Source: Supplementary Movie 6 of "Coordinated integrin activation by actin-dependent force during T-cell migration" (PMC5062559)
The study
The authors put a FRET-based tension sensor (mTFP1 and mVenus joined by an elastic linker) into the cytoplasmic tails of the integrin LFA-1 (αLβ2), express it in Jurkat T cells, and image the cells live by TIRF microscopy as they migrate. Stretching the linker lowers FRET.

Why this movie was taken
It illustrates the morphodynamics analysis. One migrating Jurkat cell is shown as a colour-coded FRET map. The paper uses an inverted heat map, so warmer colours should mean lower FRET (higher tension), but no colour key is visible in the frames supplied. Grey polygons are computed analysis windows, arranged in bands inward from the cell edge and followed over time; they are not cell structures. The construct is probably β2-TS5, and the surface probably ICAM-1 with the chemokine SDF-1α, but the caption states neither. A title card opens the file. One frame per 7 s; the clock is at upper left. Scale bar 5 µm.

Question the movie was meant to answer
How do the FRET signal and the movement of the cell edge vary across the cell and over time, and is there any relation between them?

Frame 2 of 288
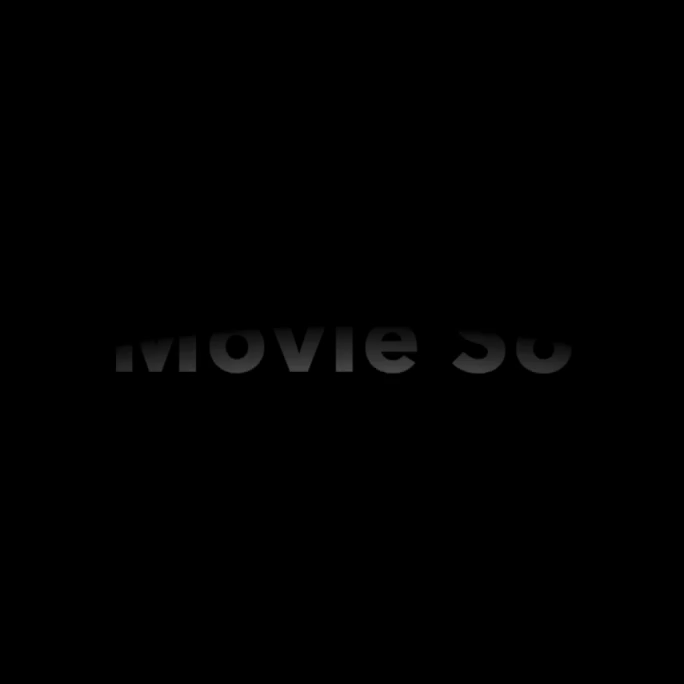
The system is a Jurkat T cell crawling by means of the integrin LFA-1 (αLβ2), which grips a ligand on the surface, probably ICAM-1, while its β2 tail connects through adaptors such as talin to actin. In migrating T cells generally, actin polymerising at the front pushes the membrane forward and also drives a rearward flow of the network. An integrin bound at both ends resists that flow and is pulled on, so the cell gains traction, and the pull is thought to help hold LFA-1 in its open, high-affinity form. Myosin contraction and integrin release then let the rear follow.

The sensor sits in this force path, probably in the β2 tail: load stretches the linker, separates mTFP1 from mVenus and lowers FRET. Each value averages many integrins, loaded and unloaded, so a small shift could mean more engaged molecules or more force on each. The experiment asks whether LFA-1 load varies between regions of the cell, and whether it rises or falls as the nearby edge protrudes or retracts.

The cell's state cannot yet be judged, because this frame holds only the title card; its polarity, edge motion and FRET pattern must wait for the first cell image.

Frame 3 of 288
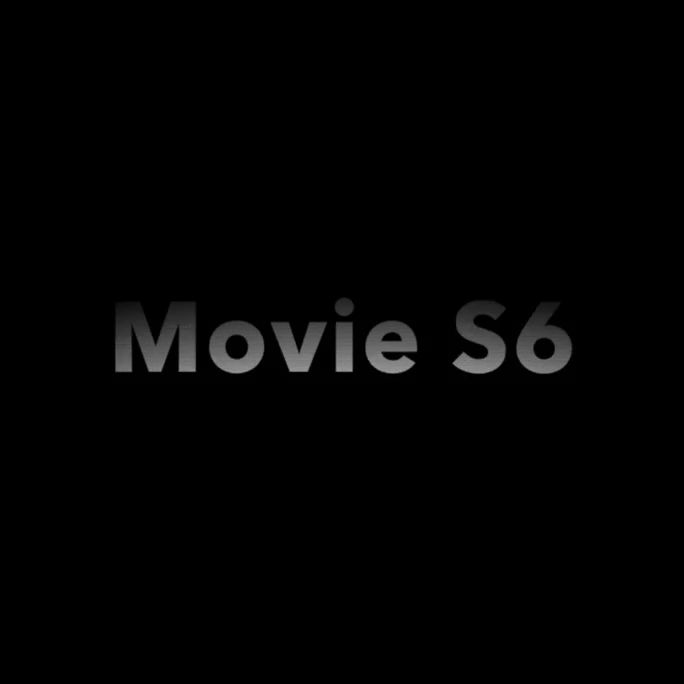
The T cell has still not appeared: the title card is fading in, so this interval says nothing about LFA-1 load, edge motion or polarity, and no experimental time should be counted for it.

When the cell does appear, its front and rear will have to be identified from which edges advance and which withdraw over several frames, because one FRET map alone cannot show direction. If LFA-1 carries load mainly where it resists actin flow, FRET should be lower behind advancing edges than behind still or retracting ones. If instead myosin pulling on attachments at the rear dominates, low FRET should gather where the edge is withdrawing. Both are expectations to be tested, not observations.

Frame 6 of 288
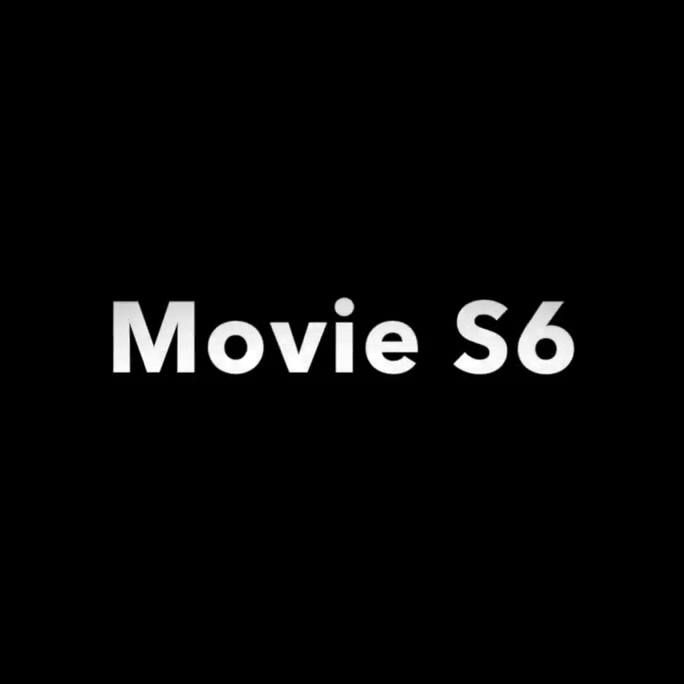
The T cell is still not in view: the title card only brightens to full strength, so nothing can be said about LFA-1 load or edge movement, and no experimental time has passed.

One point about timing will matter once the cell appears. In other studies, T cells on ICAM-1 crawl at roughly 13–17 µm per minute (PMC2994845), so an edge could move one to two micrometres in each 7 s step, while individual integrin bonds under force typically last only seconds or less. Each FRET map would therefore probably show a mostly renewed set of LFA-1 bonds. A low-FRET zone that persists across frames would mean that the cell keeps reloading integrins in that region, rather than that the same molecules stay stretched.

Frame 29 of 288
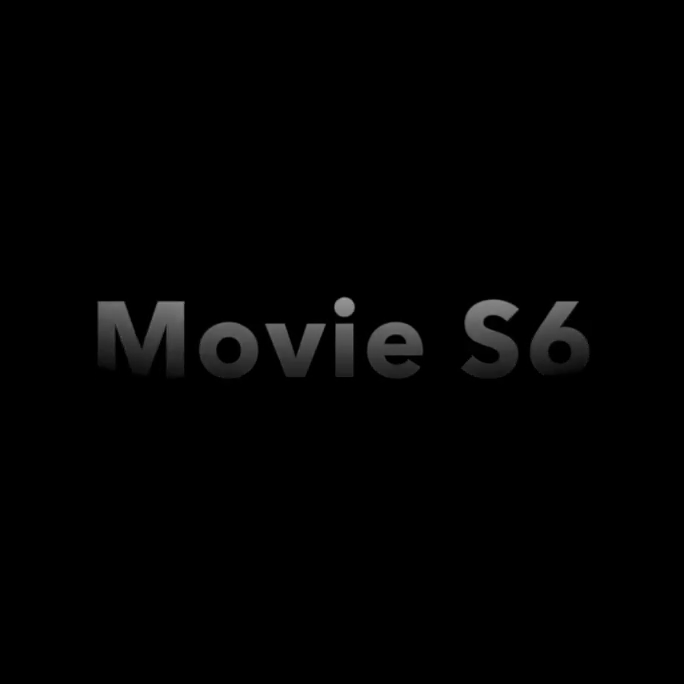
The T cell has not yet appeared: the title card held at full strength and is now fading out, so this interval carries no information on LFA-1 load, polarity or edge motion, and no experimental time has passed.

One caution for the first maps is that FRET from a sensor in the β2 tail need not report force alone. When LFA-1 is activated its two cytoplasmic tails separate, and adaptors bind close to the sensor; crowding of integrins could also allow FRET between neighbouring molecules. Any of these could probably shift the signal without stretching the linker. Low FRET in one region would therefore suggest tension there, but attributing it to force needs controls outside this movie, such as a sensor that cannot be loaded because its link to actin is missing, or the same sensor placed in the αL tail.

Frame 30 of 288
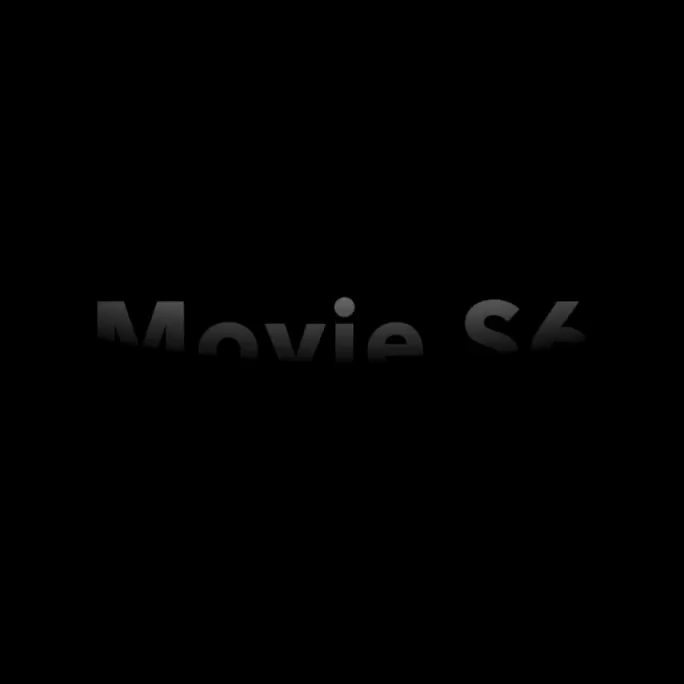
The T cell is still out of view: the title card has only faded further, so LFA-1 load, polarity and edge motion remain unknown, and no experimental time has passed.

One point about the edge itself will matter when the maps begin. TIRF excites only about the lowest 100–200 nm of a cell, so the outline followed by the analysis windows will be the border of the membrane lying close to the surface. An outward step could then mean that actin pushed the front forward, or that membrane already extended above the surface came down and attached; an inward step could mean true retraction, or that the membrane peeled away as LFA-1 let go. T cells in other studies do lift and reattach parts of their front, so edge movement here will probably mix protrusion with adhesion.

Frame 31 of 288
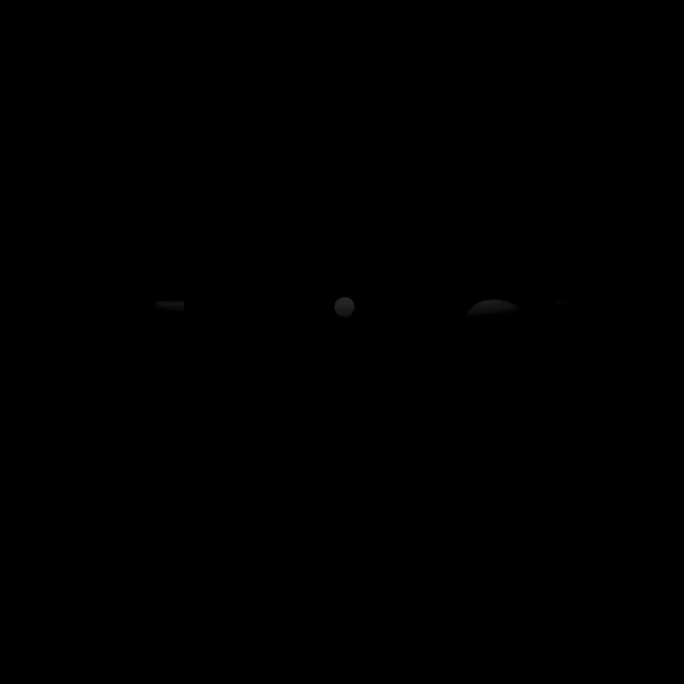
The T cell is still not in view: only the last traces of the title card remain, so LFA-1 load, polarity and edge motion are unknown and no experimental time has passed.

The depth of any low-FRET zone will help to suggest its cause once the maps begin. In migrating T cells generally, branched actin grows in a thin sheet at the front, actomyosin contracts in the region behind it, and LFA-1 in its high-affinity form is often concentrated in the middle of the cell rather than at the extreme edge. Low FRET confined to the outermost band of an advancing front would therefore fit integrins resisting newly made, rearward-flowing actin, whereas low FRET several bands inward would fit pulling by the contractile network on established attachments. Neither pattern would prove its mechanism without actin or myosin being imaged or inhibited.

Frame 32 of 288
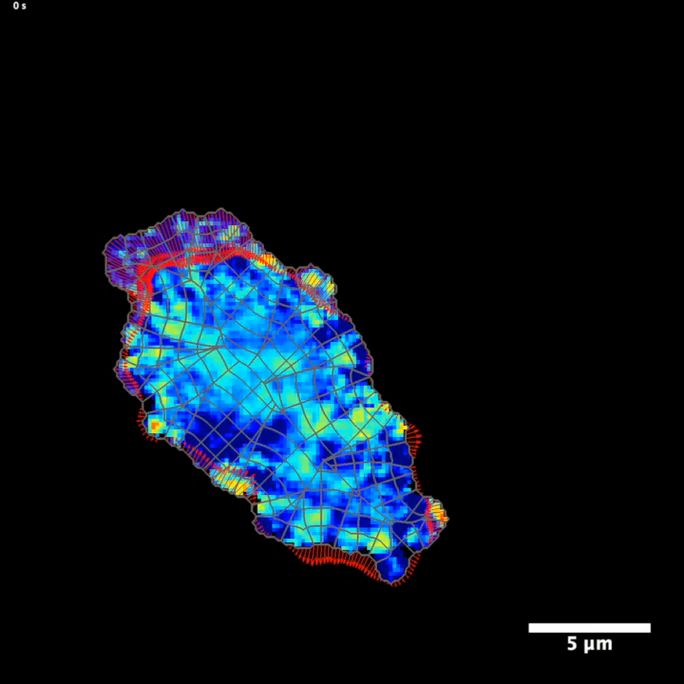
The T cell is now in view, spread and elongated to roughly 18 µm, with LFA-1 load apparently uneven beneath it. If warmer means lower FRET, moderately low FRET runs as a broad, patchy zone through the cell middle, broken by a large high-FRET patch on one side of the body; other high-FRET patches lie along the flanks, and the lowest values sit in small bumps at the margin. The middle could hold integrins loaded by the contractile network, but one map cannot show that. The bumps hold little membrane and some lie under the drawn arrows, which tint them, so their ratios are unreliable.

The small arrows probably mark where each edge point goes next. If so, the broad lobe at one end is about to lose up to 2 µm of contact while the opposite end advances by under 1 µm, suggesting the lobe is the rear. Several low-FRET bumps are also marked for withdrawal, but the lobe itself is not uniformly low. The next map must confirm these movements.

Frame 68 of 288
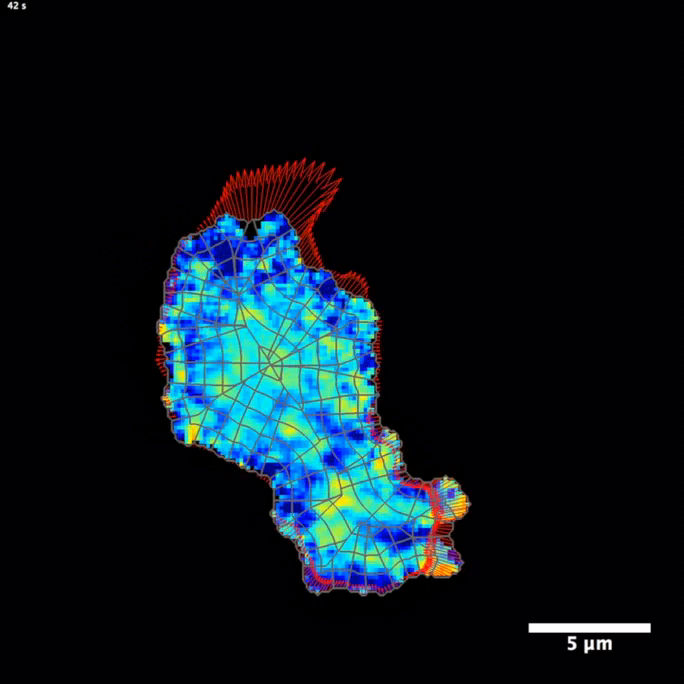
The T cell appears to be redistributing protrusion between its two ends. The broad lobe lost about 2 µm of contact in the first 7 s, confirming that the arrows show the coming step. The opposite end then advanced about 1 µm per step until about 28 s while a waist formed. The broad end began to creep out again from 14 s, pushed harder from 21 s, and by 42 s reached as far as at first, but less than half of the lost ground was covered again and part of the advance lay to one side of it. It is now marked to gain about 3 µm and the other end to withdraw, so my naming of the broad lobe as the rear was premature. Because the new edge does not retrace the old one, fresh protrusion probably adds to any reattachment of lifted membrane.

If warmer means lower FRET, a moderately loaded zone persists in the broad body, suggesting LFA-1 is continually reloaded there, probably by actomyosin. The advancing margin has mostly high FRET at 35–42 s, which fits new contacts with few loaded integrins, while the withdrawing bumps look low, partly because the arrows tint them. The lobe lost first was mostly high-FRET, so retraction does not consistently follow high apparent tension.

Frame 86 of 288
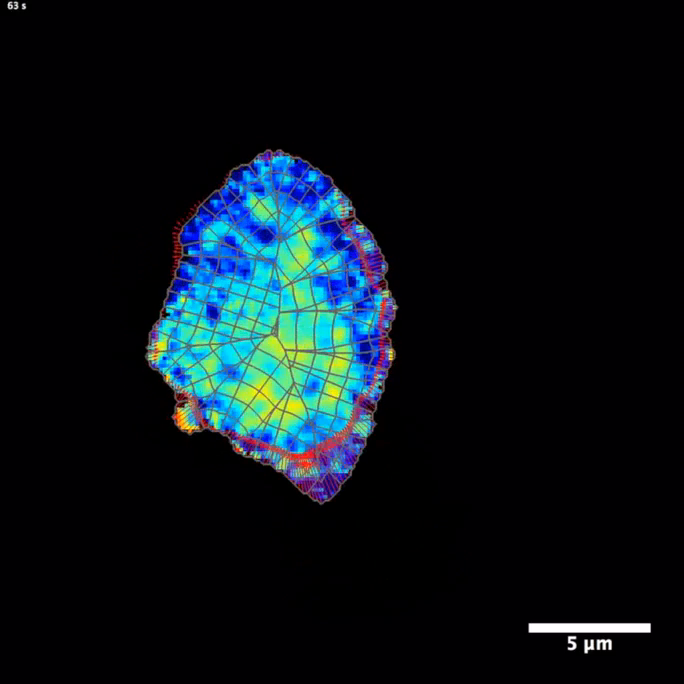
The T cell now moves with a clear polarity: the broad lobe, which I first called the rear, is the front. It gained about 3 µm of contact by 49 s, filled a notch of nearly 2 µm along its flank by 56 s, then nearly stopped. The opposite end narrowed into a tail while its tip moved less than 1 µm, then lost about 4 µm between 56 and 63 s. This order suggests that remaining LFA-1 attachments held the tail until contraction, probably by myosin, outpaced their hold; the tail may have slid in or peeled out of the TIRF layer.

If warmer means lower FRET, the advancing front stayed mostly high-FRET apart from a brief low rim at 49 s and a low patch inside its flank at 56 s, while the persistent loaded zone lay in the middle and by 63 s was strongest toward the rear. The tail had much low FRET just before release, fitting loaded attachments, although dense arrows obscure its values. The remaining tip, marked to withdraw next, is mostly high-FRET, so low FRET does not always precede retraction.

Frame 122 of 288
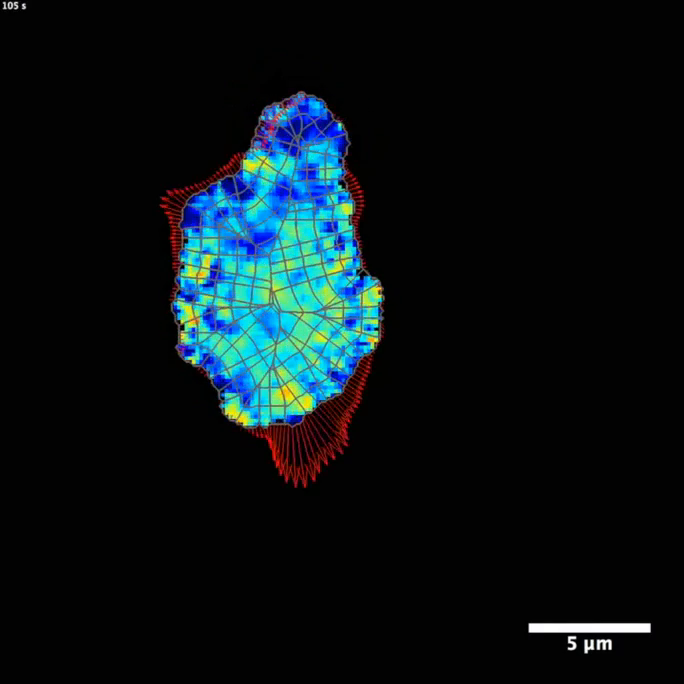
The T cell made one fast push at its front, could not sustain it, and then stalled. After the tail lost about 2 µm of contact by 70 s, the front threw out a narrow lobe of roughly 3 µm between 70 and 77 s, so fast that membrane settling onto the surface may have added to actin-driven growth. It gained about 1 µm more by 84 s, then shrank slowly, and the whole contact area fell by about a sixth from 77 to 105 s.

If warmer means lower FRET, a low-FRET strip ran from the cell middle along the new lobe at 77 s, with low values over about a quarter of it beside high-FRET corners. Most of this was gone by 84 s, and the lobe became steadily higher in FRET as it withdrew. Its LFA-1 perhaps gripped flowing actin briefly and then slipped or let go, though thin new contacts also give noisy ratios. This weakens my earlier view that new contacts start unloaded. The cell middle kept its moderate signal.

The rear stopped retreating after 84 s and is now marked to regain about 2.5 µm, so the polarity I called clear may be unstable.

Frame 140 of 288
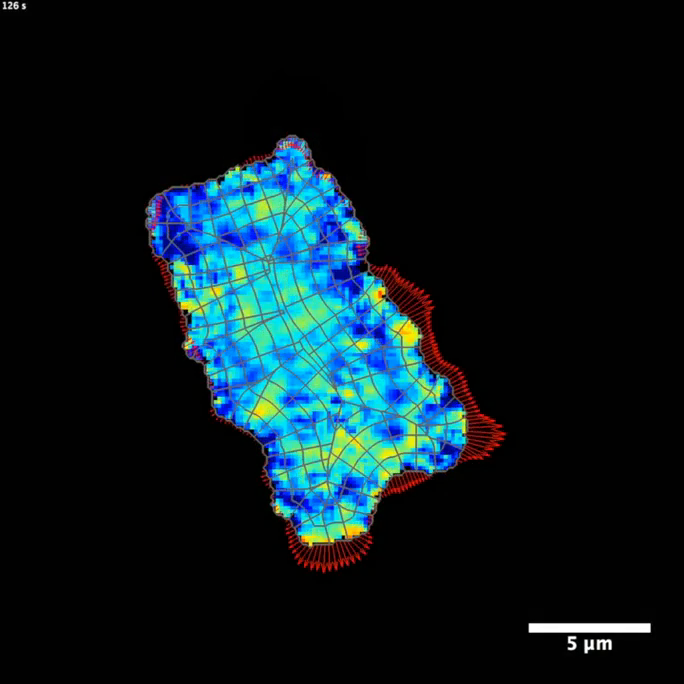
The T cell reverses its polarity: the end I had called the rear becomes the front. It extends a new lobe that gains about 5 µm of contact in 21 s, fastest in the first 7 s, and from 112 s a second protrusion breaks out on the adjacent flank, gaining about 3 µm in 7 s and broadening by 126 s. The contact area grows by half. The old front lobe narrows while its tip holds until 119 s, then loses more than 1.5 µm. Actin assembly has probably shifted to this end, while the former front is left as a narrow remnant.

If warmer means lower FRET, a low-FRET patch lay just inside the old rear before it advanced, and low values recur along the new margin through 126 s. The old lobe was high-FRET at 105–112 s, but its last tip was moderate to low at 119 s, just before it was lost. This fits LFA-1 being repeatedly loaded against actin flow at the growing edge, and perhaps loaded briefly at the failing one, and weakens my earlier view that advancing margins are mostly unloaded. The link is loose, however: the opposite flank also has low spots but barely moves.

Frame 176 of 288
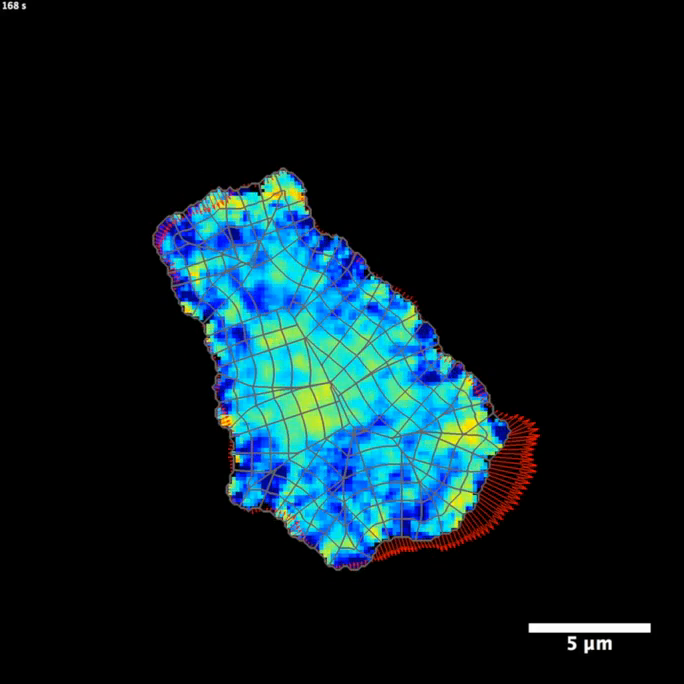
The T cell keeps its reversed polarity and merges two competing protrusions into one broad front. Both lobes gained contact by 140 s, then shrank by up to 1 µm by 147 s. The cell next filled the notch between them, closing its last part by about 1.5 µm from 161 to 168 s. Actin assembly probably spread sideways between the lobes, although membrane bridging the notch could also have settled onto the surface. The former front put out a finger of about 1.5 µm at 140 s, lost it by 147 s, and retreated only about 1.5 µm overall, so its remaining contacts probably still hold it.

If warmer means lower FRET, the central loaded zone persists, but the edge has no fixed rule: the lower lobe's tip was low before it advanced and low again after shrinking, whereas membrane beside the notch was mostly high-FRET before the fastest filling. A low patch inside the flank now marked to advance fits local loading of LFA-1, but does not show that load drives protrusion.

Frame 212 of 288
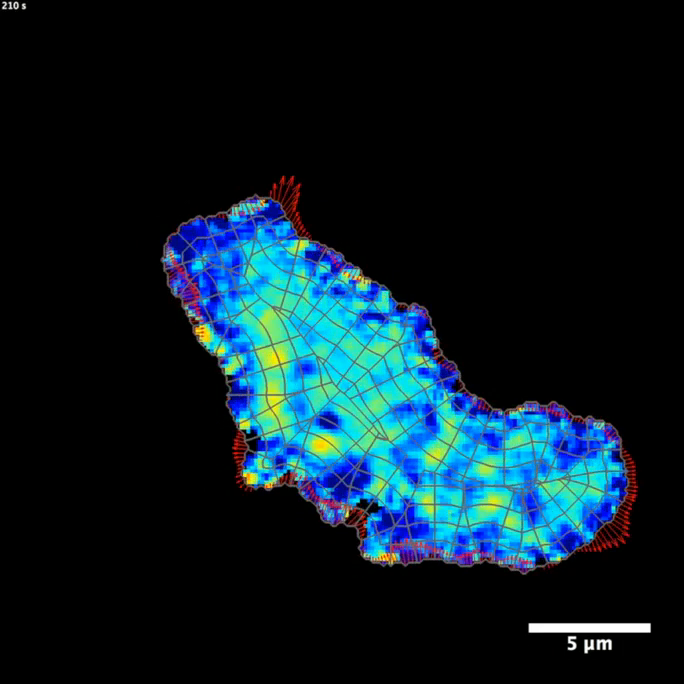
The T cell turns by extending its flank as a broad new front, bending its body toward the new direction. The lobe gains about 5 µm of contact in 42 s, mostly in two bursts, 168–182 s and 196–203 s, and its tip then slows. Actin assembly has probably concentrated there, while the earlier lower lobe tip loses about 1.5 µm. The former front withdraws only about 1 µm, so the cell stretches from about 18 to 22 µm, probably because contacts at that end still hold.

If warmer means lower FRET, a low rim precedes and accompanies the first burst, fitting LFA-1 loaded against actin flow, but the second starts from a mostly high-FRET margin. Low patches appear deeper in the lobe by 203 s, perhaps as older contacts become coupled to actomyosin. A trailing corner thins into a low-FRET finger at 203 s and is lost by 210 s, resembling a loaded attachment letting go, though so little membrane gives noisy ratios.

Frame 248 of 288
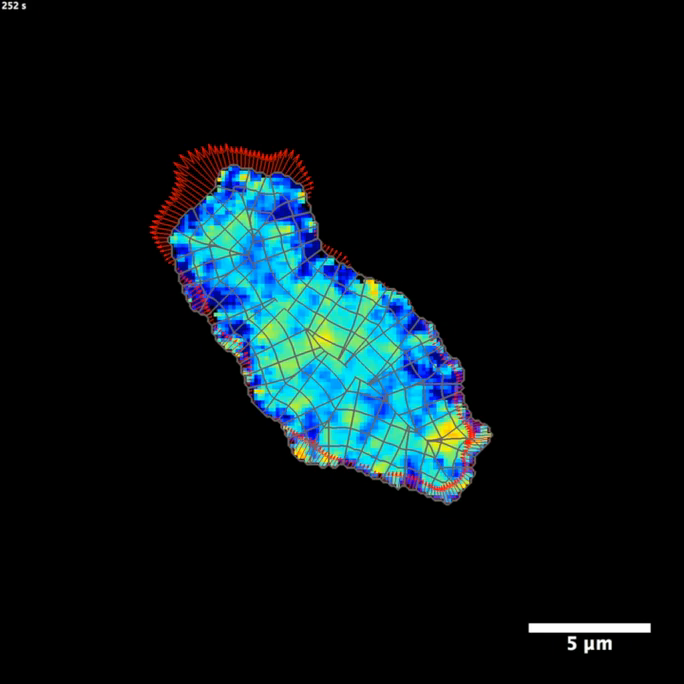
The T cell reverses polarity again, abandoning its flank lobe as the older, opposite end becomes the front. The lobe stops advancing after about 217 s, narrows and by 245 s is a thin tail, which loses about 6 µm of contact in the next 7 s. Such a sudden loss suggests that LFA-1 attachments resisted contraction and then failed together, so the tail recoiled or peeled out of the TIRF layer. Meanwhile the opposite end puts out two short-lived fingers, at 217 and 231 s, before advancing broadly from 238 s, and is marked to gain 1–2 µm more. This end had been only a narrow remnant, but it kept its hold and could rebuild protrusion.

If warmer means lower FRET, the tail tip was low just before release, fitting loaded attachments, though arrows obscure much of it. A low patch now marks the new rear. The reawakened front was largely high-FRET until moderate signal spread behind its margin by 238 s, perhaps as LFA-1 there coupled to flowing actin.

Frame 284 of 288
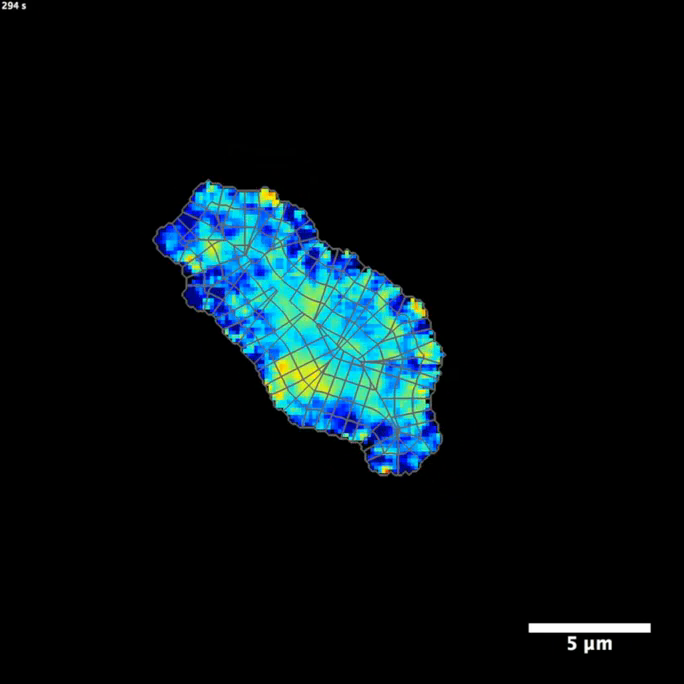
The T cell starts to rebuild its new front but cannot sustain it, and by the end loses contact at both ends. That front gains nearly 2 µm of contact by 259 s and extends a small finger by 266 s, which lasts until 280 s. It then loses about 2 µm in 7 s and keeps shrinking, so its lead was brief. The rear retreats about 1 µm by 259 s and its tip then nearly stops, while the flanks bulge slightly. By 294 s part of the rear margin has withdrawn more than 1 µm, leaving a small lobe, and contact area has fallen by about a sixth since 280 s. With neither end dominating, new adhesion no longer keeps up with release, probably because actin protrusion has faltered everywhere.

If warmer means lower FRET, the advancing front was mostly high-FRET, with moderate signal just behind it before withdrawal. Low spots recurred at the rear tip while it held, fitting loaded LFA-1 resisting contraction, and a low patch appears beside the withdrawn rear margin at 294 s. The moderate middle persists, but edge FRET predicts neither advance nor retreat reliably.

